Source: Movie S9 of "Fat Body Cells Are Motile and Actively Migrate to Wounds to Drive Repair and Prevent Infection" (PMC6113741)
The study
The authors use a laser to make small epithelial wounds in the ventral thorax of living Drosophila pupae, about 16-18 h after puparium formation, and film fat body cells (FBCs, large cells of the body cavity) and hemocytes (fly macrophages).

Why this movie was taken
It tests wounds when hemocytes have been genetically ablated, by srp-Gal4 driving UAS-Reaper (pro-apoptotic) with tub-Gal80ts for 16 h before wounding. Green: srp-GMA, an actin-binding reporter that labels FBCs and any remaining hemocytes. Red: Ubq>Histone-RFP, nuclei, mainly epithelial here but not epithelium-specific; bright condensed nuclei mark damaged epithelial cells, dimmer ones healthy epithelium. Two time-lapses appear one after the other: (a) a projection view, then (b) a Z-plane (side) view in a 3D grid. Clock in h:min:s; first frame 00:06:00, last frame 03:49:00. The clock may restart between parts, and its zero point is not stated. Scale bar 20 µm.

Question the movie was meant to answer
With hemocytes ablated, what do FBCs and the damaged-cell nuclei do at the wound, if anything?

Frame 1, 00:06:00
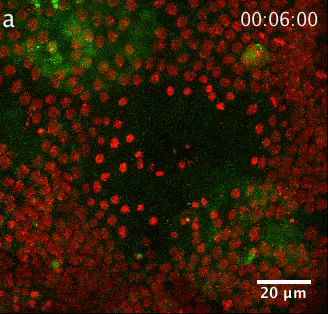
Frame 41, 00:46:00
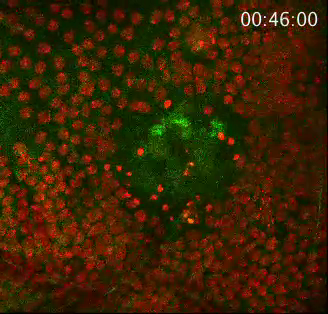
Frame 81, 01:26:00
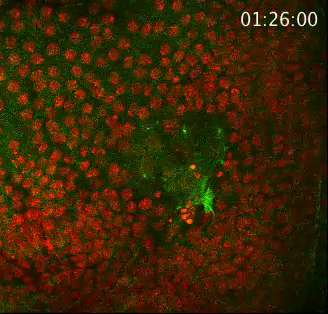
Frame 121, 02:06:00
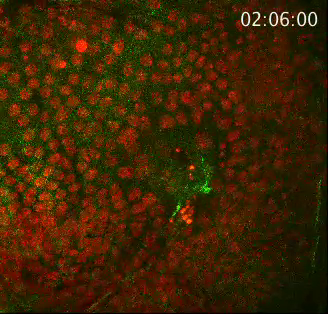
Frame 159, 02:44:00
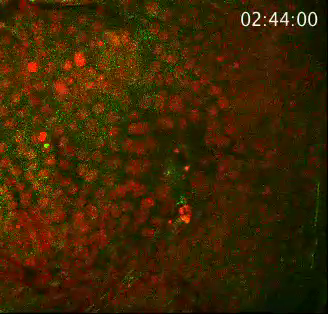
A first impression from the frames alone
The FBC's actin assembly travels one way around the wound rim and largely skips the left side. Frames: srp-GMA is strongest at the upper margin at 33-46 min and at the upper right by 51-60. It forms a continuous arc down the right side at 69, concentrates at the lower right from 69-86, and becomes a strand beside the lower debris cluster from about 109. The left margin gets only small, brief patches. The sequence covers about half the perimeter in one direction; I roughly estimate 1-2 µm/min. Known: FBCs swim using travelling actomyosin waves. Inference: the swimming wave may continue as a slow, rim-following wave once the cell is held at a wound, so it would clean the edge in sequence. Alternatively, each patch responds independently to local debris or open edge. The arc at 69 min favours continuity, but this is one cell and one circuit.

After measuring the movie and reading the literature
Actin patches step around one wound's edge
In one fat body cell plugging a fly skin wound, bright actin first spreads to both sides of the top edge and later appears at the lower right, so it does follow an order down the right side but in jumps and with an equal early patch on the left, which fits local protrusions better than one wave travelling around the rim.

First, the limits: this is one cell in one wound, and the tests that would settle the cause (a lamellipodial or myosin marker here, many wounds, moved debris) cannot be run on it.

A giant fat body cell enters the wound from the top of the field and plugs it. Its actin is brightest at the top in frames 28-43, at the upper right from about 40, and at the lower right from about 58; the lower-left rim stays almost bare. Drift and saturation are too small to make this. Taken alone, the right half is ordered clockwise: its centroid moves from about 20° to 128°, and its profile shifts clockwise in 84% of 10-min comparisons. That part of the reader's account stands.

The one-way journey does not. As the top patch breaks up it divides to both sides, and between frames 45 and 60 the left half carries as much bright actin as the right (989 against 923 µm²·min; robust to settings). The right half itself moves in jumps: it sits at 67-78° for about 10 min, then a new patch starts deeper inside the footprint with a dim gap before it. In 80% of 2-min comparisons nothing shifts, whereas a simulated wave of the reader's course, even with a bright static left patch, shifts clockwise in 89-100%. Counter-evidence remains: the patches are joined in space and time at thresholds of 40 and below, and onset times depend on threshold. After frame 76 the lower-right patch stays for an hour, and the strand by the debris is present beside it at a fixed angle.

I favour local lamellipodia made as the cell seals the margin, at about 0.65. The patches look ragged and spiky; Fascin patches in S5 also begin at one site and spread both ways, and S4 shows fans without a steady direction: 0 of 2 testable movies show a circuit. The paper reports rim lamellipodia and prints this movie with the patches unmarked. What sets the order is untested. Filling of each sector precedes the lower-right patches by 18-31 min and covers the bare sector too, so it is not enough; debris is not enough either. Cell tilt may hide actin at the lower left.

Swimming cells make waves at seemingly random sites, about two per 20 min, unlike this slow, lasting pattern; no continuity with swimming was shown. What is new is a sided, stepwise order in one cell, within a behaviour already published.

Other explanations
1. Slow rim-following wave, continuing the swimming wave: about 0.15. For: top to right to lower-right order, clockwise right half, faint arc at 62-69. Against: equal early left branch, jump and plateau (67-78° in 46-56), no 1-2-min shift although a simulated wave is found, lower-right patch that stays for over an hour. A wave splitting both ways and dying on the left is not excluded. Continuity with the swimming wave was not tested.
2. Debris sets the order: about 0.10. For: upper-right patch touches two condensed nuclei at 46-56; lower-right patch and strand abut the debris cluster. Against: about 200-300° held many condensed nuclei to about frame 45, yet 210-270° built no patch. Only judged by eye and kymograph, not by a statistic.
3. Cell tilt or depth makes only some margins visible: about 0.07 alone, a likely contributor to the bare lower left. FBC light scatter is reported. Not testable from a projection; the side-view part shows another framing of time and cannot be matched by sector.
4. Surviving hemocytes: about 0.03. srp-GMA would label them and small green bodies appear in the side view; a small blob at 292-296°, frames 48-58, could be one.

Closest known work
Nearest: PMC6113741 (opened; source): FBC rim lamellipodia at wounds in Fimbrin, Ena and Fascin. Left as new: only the timing by sector in 1 GMA cell with hemocytes ablated, and a bare lower left rather than a ring. PMC12148041 (opened, passages): actomyosin waves in unwounded swimming FBCs, about two per 20 min, repeatedly on one side or in seemingly random places, no front lamellipodia; no held wound cell in the passages read. PMC3305346 (abstract only): curvature waves along Dictyostelium edges at about 35 µm/min, a true edge wave and much faster. PMC3206032 (abstract only): ventral adhesive actin waves in mammalian cells.

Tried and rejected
Steady wave by kymograph and cross-correlation with simulated waves: rejected for the whole rim; on the right half alone it came out clockwise at lags 5 and 10, against my first reading, and is reported. x-y-t connectivity: patches separate at 45 and above, joined at 30-40. Threshold and centre changes: left/right balance robust, lower onsets not. Coverage as the trigger: long lags and covered sectors with no patch, so not sufficient. A weak rise between the patches (84-108°, 30-52 in frames 44-70) shows no clean travelling peak, but includes nearby debris signal and is inconclusive. Free-edge prediction from nuclei: unusable because debris is taken for the edge. Debris order: not sufficient.

